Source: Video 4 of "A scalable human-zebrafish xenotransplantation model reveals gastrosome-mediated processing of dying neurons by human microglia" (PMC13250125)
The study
The authors inject microglia-like cells, made from human induced pluripotent stem cells, into the optic tectum of living zebrafish embryos at 2 days post fertilization, and film how these human cells behave in a brain where many neurons die during development.

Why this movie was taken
It is part of the basic description of the transplanted cells among their neighbours. Green: wild-type human microglia-like cells carrying cytoplasmic mEGFP. Orange: zebrafish apoptotic neurons, labelled by the neuronal reporter Tg(nbt:dLexPR-LexOP:secA5-BFP). According to the matching figure, the host is an Irf8st95 mutant, which lacks its own microglia and macrophages, at 3 days post fertilization, 1 day after injection. Light-sheet microscopy (Bruker Luxendo TruLive3D), shown as one 3D rendered view inside a box outline; the matching figure gives 5 min between time points. The printed clock (h:min:s) runs from about 0:01 to 2:18. The view and zoom change: the scale bar reads 7 µm in the first frame and 5 µm in the last.

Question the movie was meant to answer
How do the human cells and their branches behave in relation to the labelled neurons around them over time?

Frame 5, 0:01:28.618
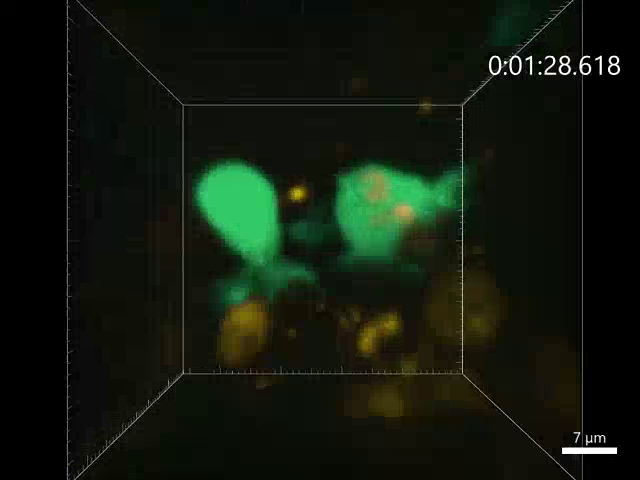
Human microglia-like cells are the only large phagocytes expected in this patch of tectum, because irf8st95 mutants lack their own microglia and macrophages at this age (PMC4304715). Many neurons die here as the brain is wired. Dying neurons normally expose phosphatidylserine, an "eat-me" lipid; the neuron-driven secA5-BFP, a secreted annexin A5, binds it and marks corpses and fragments. Zebrafish microglia probe with thin actin filopodia and thicker branches that contain both actin and microtubules, and it is the thicker ones that can engulf (PMC9674339). Cargo is then digested in acidifying phagosomes. The movie asks whether human cells do this with fish neurons, one day after injection.

Two mEGFP-filled cells are in view, each with a soma about 10–15 µm across. One has a smooth, rounded body that tapers to a stalk and splits into short branches, the tips lying beside an annexin-marked body 6–8 µm wide, large enough to be a whole dying neuron. The other has a stout process at one side and annexin-marked patches within its outline. These are probably engulfed neuronal debris, but in a single rendered view they could lie in front of the cell. A speck about 2 µm wide sits between the two somata, apparently untouched, and more marked material lies nearby. The cells are thus polarised and close to targets; uptake itself has not yet been seen.

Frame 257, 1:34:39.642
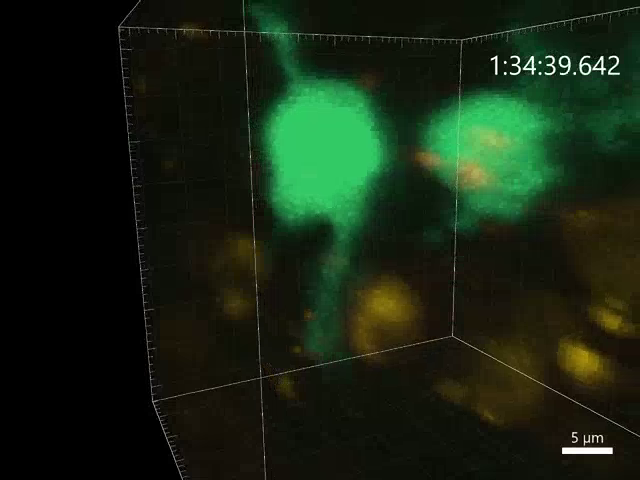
The human cells are sampling their surroundings with branches while their somata shift by only a few micrometres. The tapered cell first straddles the large annexin-marked body with a fork, then runs a single process along its flank. This reaches roughly 15 µm by about 1:03, shrinks to a short stub by 1:19 as branches spread elsewhere, and has regrown by 1:34. Such turnover within 15 minutes is easily fast enough for dynamic microglial branches, which in zebrafish's own microglia contain actin and microtubules and move several micrometres per minute (PMC9674339); the rotating view distorts lengths. The body is repeatedly approached but not engulfed; it may be too large, or not yet displaying enough eat-me signal.

The neighbour's marked patches stay within its outline as the view turns, strengthening the case that they are internal cargo, probably in phagosomes. At 1:03 the small speck lies near a rounded mEGFP-positive tip beside this cell. Between about 1:10 and 1:19 it closes on the cell's facing edge and then overlaps it. The view turns over the same minutes, so overlap at different depths explains this as well as capture does, and uptake is not shown.

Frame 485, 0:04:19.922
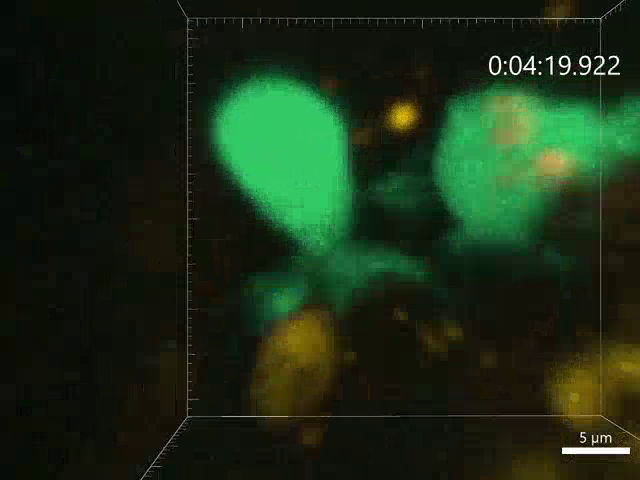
The human cells go on remodelling their branches until about 2:29 without clearing the large annexin-marked body, and the tapered cell now works on a second target. From about 1:36 it sends a branch to a dimmer annexin-marked body, roughly 5 by 7 µm, on its other flank. The branch caps this body at 1:42, leaves it by 1:48, lies across it again at 1:52 and ends on it in a thick club at 1:57–1:59. By 2:02 the branch is withdrawn and the second body remains, so this contact too was transient.

Over the same step the cell redirects and draws out toward its neighbour. The small speck, free in the gap at 1:48 and beside the cell's edge until about 1:59, now lies within this extension, dulled as if covered by cytoplasm. By 2:11 it sits at the cell's retreating tip, and by 2:17–2:29 marked specks lie between the two cells. The cell may have gripped the speck without keeping it, but overlap in depth is possible.

The neighbour's inclusions persist, consistent with retained phagosomal cargo, while further mEGFP-filled cells or branches come into view behind it. The clock then runs backwards, so the forked branches and free speck at 0:04 are the opening state replayed, not regrowth or release of debris.

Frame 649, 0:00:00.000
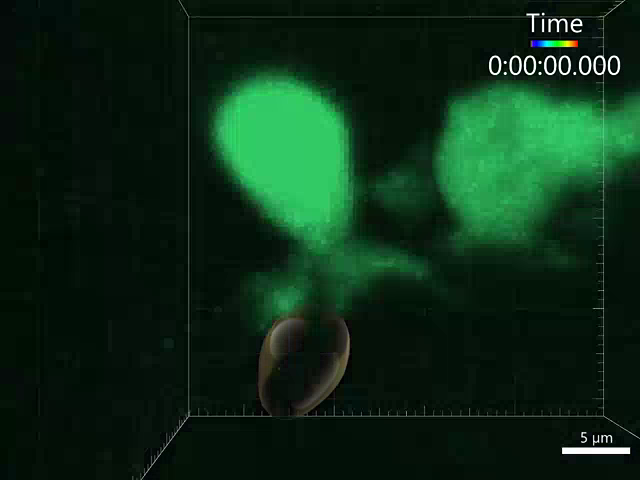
The system has not advanced here: the clock is at 0:00 and both human cells hold their opening shapes, so the disappearing signals are channels being switched off, not corpses being cleared. The smooth shell around the large annexin-marked body is a computed outline, not a phagocytic cup. It shows a target of roughly 6–7 µm, with branch tips of the tapered cell touching or overlapping its near edge but not enclosing it.

Seen without mEGFP, the neighbour's cargo resolves into two compact annexin-marked bodies about 2–4 µm across, a size suited to apoptotic fragments in phagosomes. With mEGFP alone, that soma looks slightly mottled, with a dimmer patch near the upper body. This would fit a phagosome excluding cytoplasmic mEGFP, but is too subtle to prove internalisation.

A faint, diffuse annexin patch also overlaps the tapered cell's lower soma, previously masked by mEGFP. It could be partly digested cargo, material at another depth, or background signal.

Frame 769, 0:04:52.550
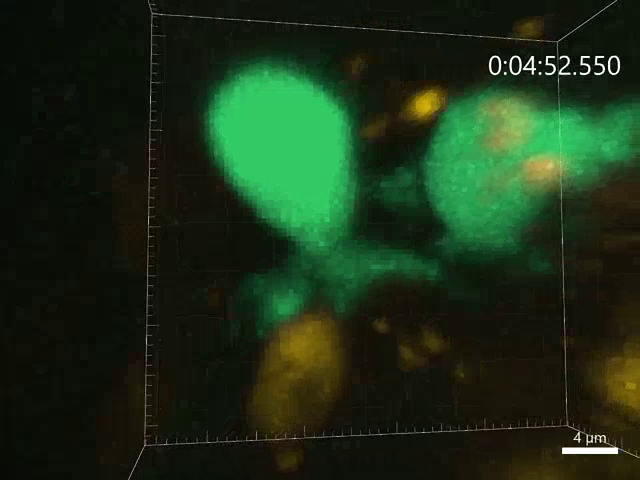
The human cells have barely changed: the clock has restarted and, by 0:04:52, covers less than one 5-minute sampling step. The annexin signal returning is the channel being switched back on, not new neuronal death. The tapered cell keeps its forked branches, one tip still beside the large annexin-marked body, which remains unenclosed. Contact or close approach alone is evidently not enough to start visible uptake on this timescale.

As the view tilts, the neighbour's two annexin-marked bodies stay together within its soma, again consistent with phagosomal cargo. The free speck, by contrast, shifts from the gap to overlap that cell's edge, while the cell extends no new branch toward it. This is probably parallax between different depths, and it shows how easily a turning view can mimic capture. Several fragments of about 1–2 µm below the tapered cell's side branch also remain uncollected, so debris within a few micrometres is not automatically cleared.

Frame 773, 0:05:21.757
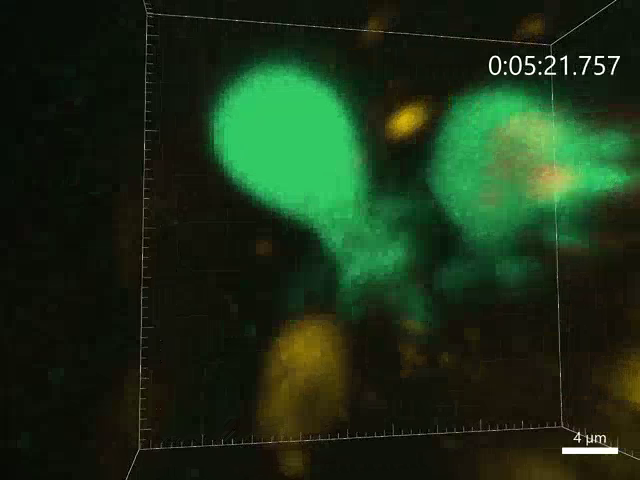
The tapered human cell has rebuilt its branches as the clock passes 5 minutes, probably a single sampling step, so the intermediate movements are unseen. It withdraws the branch whose tip lay beside the large annexin-marked body. In place of its long side branch it has a broader sheet-like stalk ending in two short prongs. Tip displacements of roughly 3–5 µm give at least 1 µm/min. This is only a lower limit: the thick, actin- and microtubule-containing branches of zebrafish's own microglia extend at about 6 and retract at about 4 µm/min (PMC9674339), so the whole change could take a minute or two, and its speed does not reveal which cytoskeleton drives it. The soma only leans a little.

The large body keeps its size and signal after the branch leaves, so this looks like a brief touch or near-approach without uptake. One prong now ends beside the 1–2 µm fragments ignored earlier, but none is visibly enclosed. The neighbour's far process now appears split into several fingers, while its two annexin-marked bodies stay within the soma. The free speck is separate from both cells and so remains uncollected.

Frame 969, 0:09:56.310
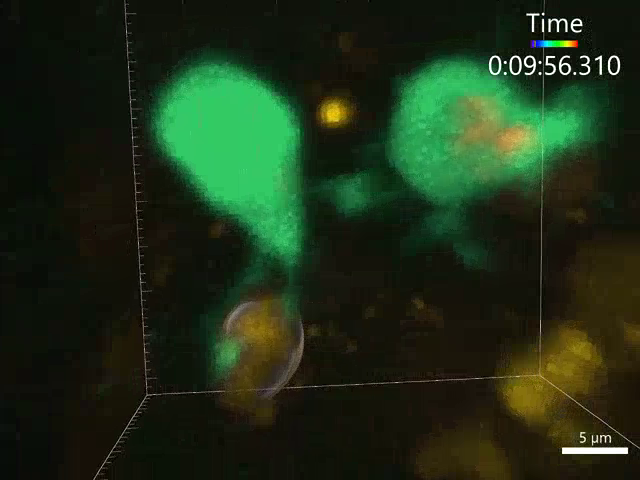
The tapered human cell returns to the large annexin-marked body it left one time point earlier. It withdraws its two short prongs and, probably within one 5-minute step, sends a slender process about 8 µm past its stalk, an average of at least 1.5 µm/min. The process ends in a swelling about 2 µm wide on the body's flank, while a fainter strand reaches the near edge. With the clock held at 9:56, the swelling stays on or just inside the body's computed outline as the view turns, so close contact, within resolution, is much better supported than before. The touch at 0:05 was thus one visit in a series. The swelling could be a probing branch tip or the start of a phagocytic cup, but the body is not enclosed.

The neighbour's marked bodies stay within its profile from the new angles, strengthening the case for internal cargo. The free speck separates from it in some views, so it remains uncollected. A faint branch with a thickening now spans part of the gap between the cells; its links to both are about equally faint, so its parent cell cannot be told.

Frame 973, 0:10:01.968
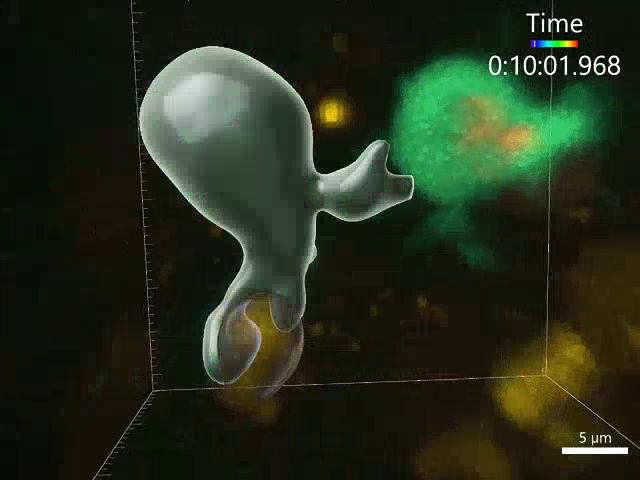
The tapered human cell is probably at the same sampled time point as before. The clock gains under six seconds, and the neighbour, its cargo and the free speck are unchanged. The smooth body that replaces its mEGFP signal is a computed surface, so its apparent swelling is not growth.

This surface clarifies how the cell meets the large annexin-marked body. A longer arm with a broad, rounded end overlaps one flank while a shorter, blunt arm reaches the near edge at the other, leaving marked material exposed between them. This two-armed grip could be an early, open phagocytic cup or just two probing branches; the far side remains uncovered, so engulfment is not shown.

The outline also assigns the branch across the gap to the tapered cell. On that reading the cell probes in two directions at once, toward a corpse and toward another phagocyte. The mEGFP link to the soma is faint, however, and the branch's squared-off tip may be a segmentation boundary, so both its parentage and any contact between the cells are uncertain.

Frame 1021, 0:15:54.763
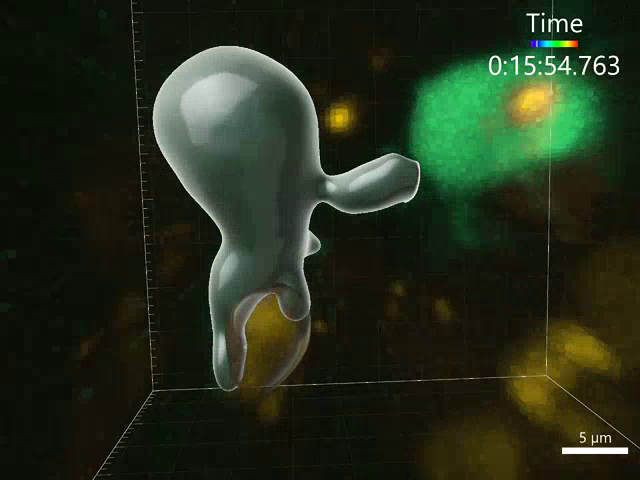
The tapered human cell keeps hold of the large annexin-marked body through the next sampled step, its first contact here to outlast one step since the clock restarted. Nothing changes until about 15 minutes. Then the longer arm loses its rounded end and lies along the flank as a slimmer finger with a thicker base, while the shorter arm stays at the opposite edge. Marked material remains exposed between them and the body has not shrunk, so this is a sustained grip, perhaps a stalled or early cup, but not engulfment.

The branch toward the neighbour drops one prong but stays extended, so this cell remodels several branches at once.

The neighbour pulls in its far process and largely loses its lower branches. Its two marked bodies give way to one brighter body about 3 µm wide, some 3 µm from the nearer original. Phagosome movement or fusion could explain this, but so could overlap in depth or fading of one body. The free speck remains uncollected.

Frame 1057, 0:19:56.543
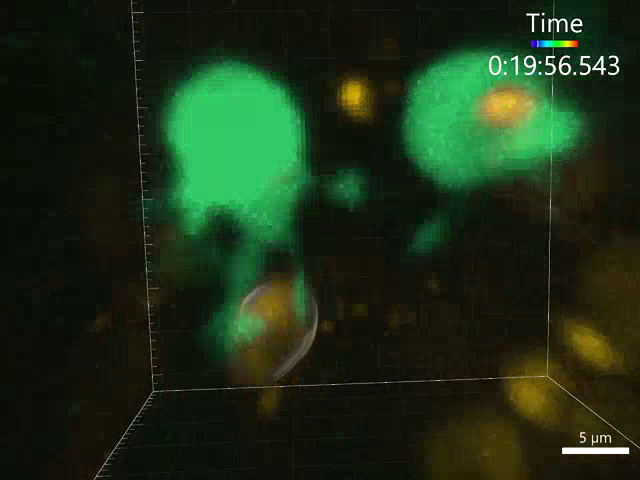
The tapered human cell keeps its two-armed hold on the large annexin-marked body into a third sampled step, but the grip does not close. Both cells are static until after 19:20, then change together by 19:56, probably one 5-minute step. The longer arm shortens by about 2 µm and again ends in a broad swelling overlapping the body's flank, while a thin strand follows the opposite edge. The body stays about 6 µm wide and partly exposed, so repeated arm remodelling around a persistent target fits probing or a stalled cup better than steady engulfment.

The branch toward the neighbour retracts about 4 µm, leaving a rounded tip joined by a barely detectable neck and ending any apparent contact. The return from computed surface to mEGFP makes thickness hard to compare.

The neighbour stays elongated, shortening only from about 15 to 14 µm as its far pole narrows to a blunt point. Its marked body shifts about 2 µm but stays within its profile, consistent with a moving phagosome. The free speck also shifts about 2 µm, uncollected.

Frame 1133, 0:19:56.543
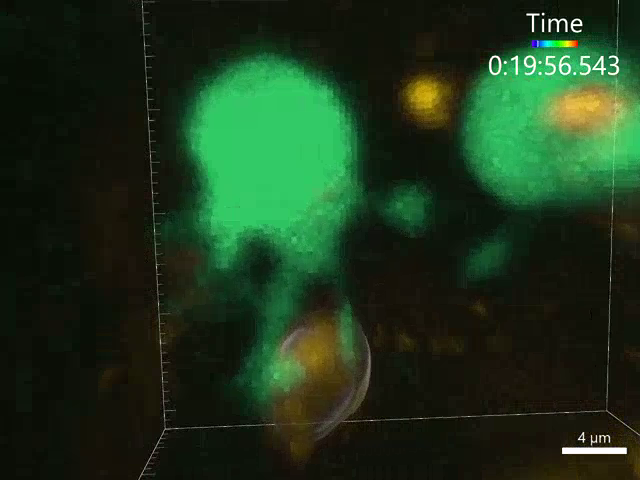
The human cells do not advance here: the clock holds at 0:19:56 while the view enlarges and turns slightly, so this is a closer look at one sampled moment of the stalled grip.

The tapered cell's swollen arm still overlaps one flank of the large annexin-marked body and the thin strand follows the other, with marked material exposed between them and trailing below. The cell therefore has no closed cup visible from this angle. At its base, a dark gap about 2 µm wide is bordered by mEGFP-filled cytoplasm. It is probably space between branch roots, though a vacuole excluding mEGFP is possible.

The rounded tip facing the neighbour, about 2.5 µm across, keeps only a very faint neck. It may be a retracting branch joined by a tether near the resolution limit, or a shed fragment. A separate mEGFP-positive piece below the neighbour could likewise be a thinly connected branch or cell debris.

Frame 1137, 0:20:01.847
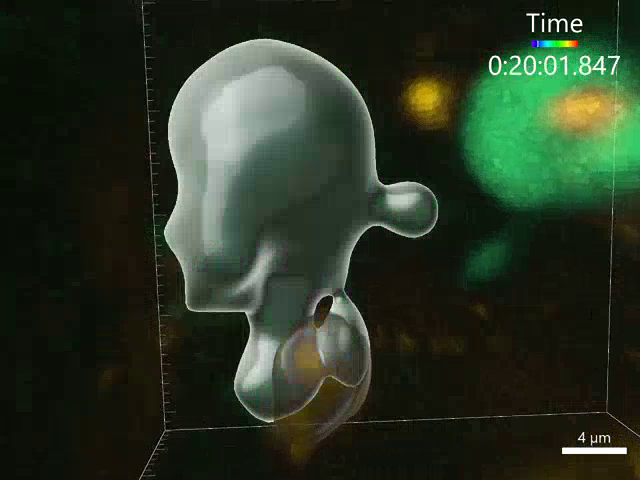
The tapered human cell is probably still at the same sampled moment, since the clock gains only about five seconds and the neighbour, its cargo and the free speck are unchanged. The computed surface replacing its mEGFP does not mean the cell has grown.

The surface does suggest that the cell's grip is more cup-like than two separate arms. The thin strand becomes a lobe about 3 µm wide, and a curved rim appears to join it to the swollen arm across the upper part of the large annexin-marked body, leaving a hole about 1 by 2 µm near their base. Marked material still extends beyond the rim, so this could be a partial phagocytic cup, but engulfment remains incomplete. Because the surface runs wider than the visible mEGFP, it may exaggerate coverage and bridge gaps.

The rounded tip facing the neighbour is joined by a clear neck, favouring a retracting branch over a shed fragment, with the same caution about smoothing. The dark basal gap is covered or smoothed over, so its nature stays unresolved.

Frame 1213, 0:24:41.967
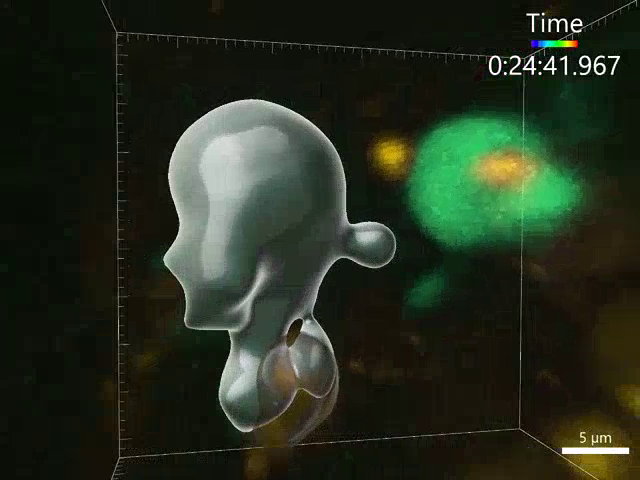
Neither human cell visibly changes its shape or its hold on debris. The clock advances less than 5 minutes, so this is probably still one sampled moment, and the stillness cannot show that the grip is stable between samples. The tapered cell's computed rim keeps its small basal opening as the view turns slightly, and annexin-marked material still extends beyond it, so the large corpse remains only partly covered.

The neighbour, now wholly in view, is about 12–13 µm long with a blunt taper at its far pole, so it keeps a clear polarity. Its marked body, about 4 by 2 µm, stays near the base of this taper, as retained phagosomal cargo would. The mEGFP-positive piece below it seems faintly linked to the soma, slightly favouring a thin branch over debris.

The free speck appears closer to the neighbour's edge, but with the cell unchanged this is probably parallax, not capture.

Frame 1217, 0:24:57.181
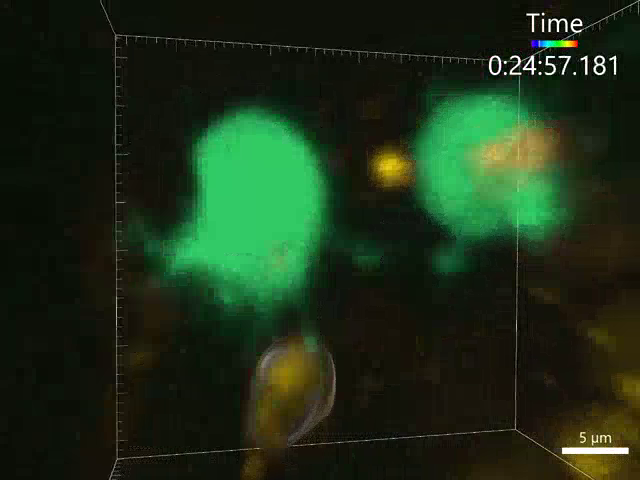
The tapered human cell has largely let go of the large annexin-marked body, probably in one 5-minute step that also coincides with the return from computed surface to mEGFP. The swollen arm seen directly in mEGFP at 19:56 is gone, so the release is unlikely to be only a display effect. A gap of about 2 µm now separates most of the stalk from the body, with just a faint strand and a tip about 1 µm wide at its near edge. The body remains about 6 µm across and marked, so my partial-cup reading now looks more like reversible probing, or an abandoned attempt at uptake. Abandonment is ordinary: zebrafish's own microglia abort about 40% of their cups (PMC9674339).

The same cell extends a side process on the face away from its neighbour, while the rounded tip facing that neighbour has dimmed to a faint remnant. A faint annexin-marked patch about 1.5 µm across shows in its lower soma, so this cell may hold a little cargo of its own.

The neighbour's cargo spreads to about 6 by 3 µm and reaches its edge, perhaps by phagosome movement, though this weakens the case that all of it is internal. The free speck remains uncollected.

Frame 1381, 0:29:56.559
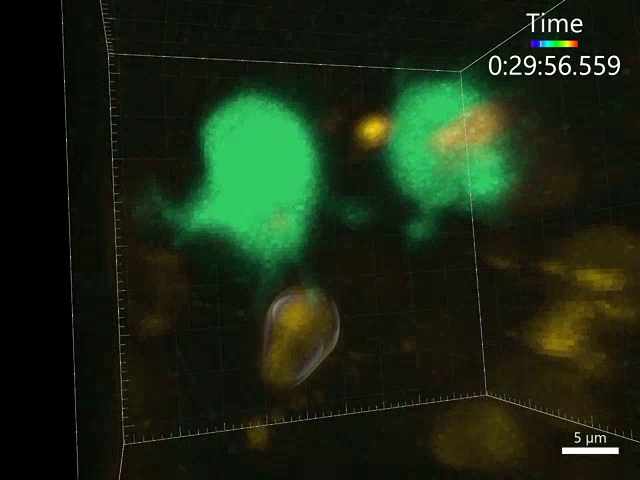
Neither human cell visibly changes. The clock covers just under 5 minutes, so this is probably one sampled moment seen from a turning viewpoint, and it cannot show whether the release of the large annexin-marked body lasts. From these new angles, a gap of nearly 2 µm still separates most of the tapered cell from that body. Only a faint haze and a dim tip reach its near edge, so the release does not look like an effect of viewing angle, although a very thin tether could go undetected.

The small marked patch in the tapered cell's lower soma keeps its place there throughout the turn, as internal debris would. The neighbour's elongated cargo likewise stays with its soma. It still reaches the far edge, however, so it could be partly internal or pressed against the surface. The mEGFP-positive piece below this cell now shows a narrow link to the soma, favouring a short, bulb-tipped branch over shed debris. The free speck seems to touch the neighbour, then partly separates as the view turns, so this is apparent contact through parallax, not capture.

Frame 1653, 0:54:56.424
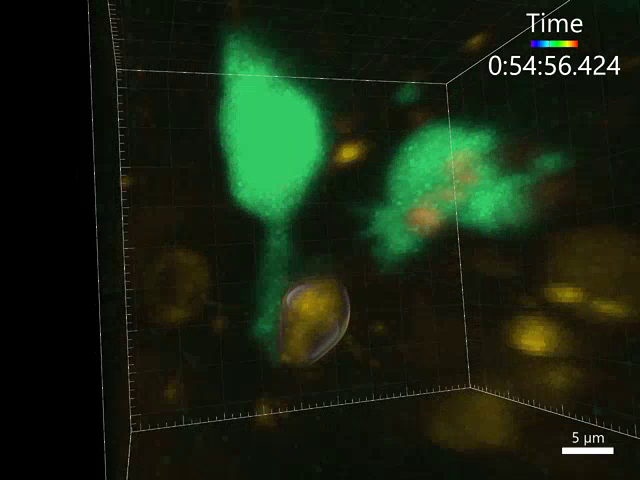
The tapered human cell returns to the large annexin-marked body, so the release at about 0:25 was temporary and may have been one abandoned attempt followed by another. By 0:33 it has largely withdrawn its opposite side process and sent one arm some 8 µm along the body's flank, probably within one sampled step. By 0:42 the arm is thicker where it overlaps the near flank. By 0:50 it is a slim stalk of about 14 µm beside the same flank, while the soma shifts away by about 4 µm and draws out a blunt pole on its far side. Actin and microtubules together probably built so thick an arm; tension as the soma moved may have thinned it. The body stays in place, marked and unenclosed, arguing for repeated probing over progressive engulfment. The faint patch in this cell's lower soma is still there at 0:33, fainter after 0:35.

The neighbour's cargo separates into at least two patches, one in a new lobe pointing toward the large body. Redistributing within the changing cell favours phagosomes, though overlap remains possible. The free speck is still uncollected.

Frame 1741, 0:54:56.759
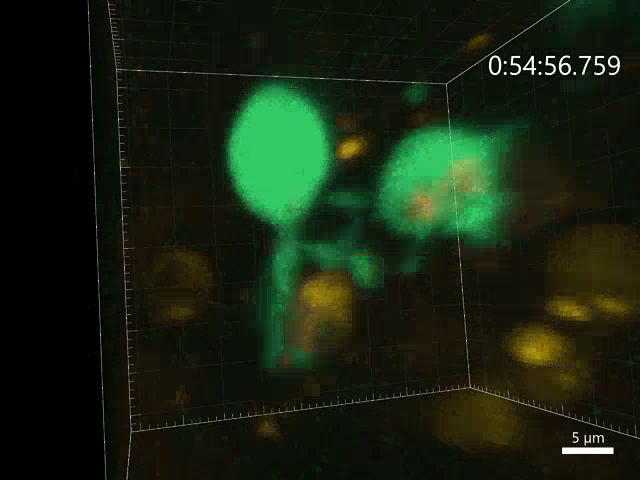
The tapered human cell now reaches around the large annexin-marked body instead of only lying along one flank. Although the clock gains just 0.3 seconds, both cells change shape together, so this is probably the next 5-minute sample. The arm keeps its length of about 14 µm but sends a side branch some 9 µm over the top of the body, ending in a bulb at the opposite edge, and its tip hooks beneath the base. At the same time the soma withdraws its far pole by about 5 µm and becomes oval. Branch protrusion toward the target, with contraction at the rear, would explain this. Wrapping on three sides reopens the possibility of an early cup, which I had discounted, but the body stays marked and exposed; its missing shell is only the computed outline switched off.

The neighbour retracts its lobe and far process while its marked patches stay within the rounded soma, as phagosomal cargo would. The free speck remains uncollected.

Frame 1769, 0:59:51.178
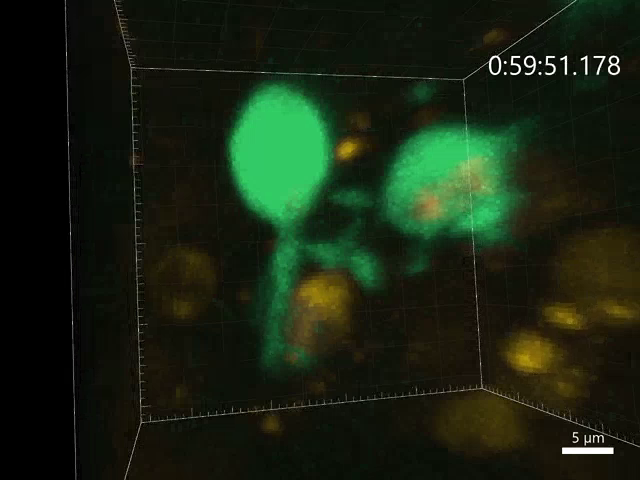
Neither human cell visibly changes. The clock covers just under 5 minutes, so this is probably one sampled moment seen from a slowly turning viewpoint, and it cannot show whether the wrap around the large annexin-marked body lasts.

The turn does help to test that wrap. The tapered cell's main arm stays along one flank and its hooked tip still overlaps the base, but the bulb of the side branch now stands roughly 1–2 µm off the opposite edge. That branch may therefore arch past the body at another depth, so my three-sided wrapping was probably overstated. A loose set of probing branches fits better than a closing phagocytic cup, although thin membrane between them could go undetected.

The neighbour's two marked patches keep their spacing inside its soma, again consistent with phagosomal cargo. The free speck stays in the gap between the cells, uncollected.

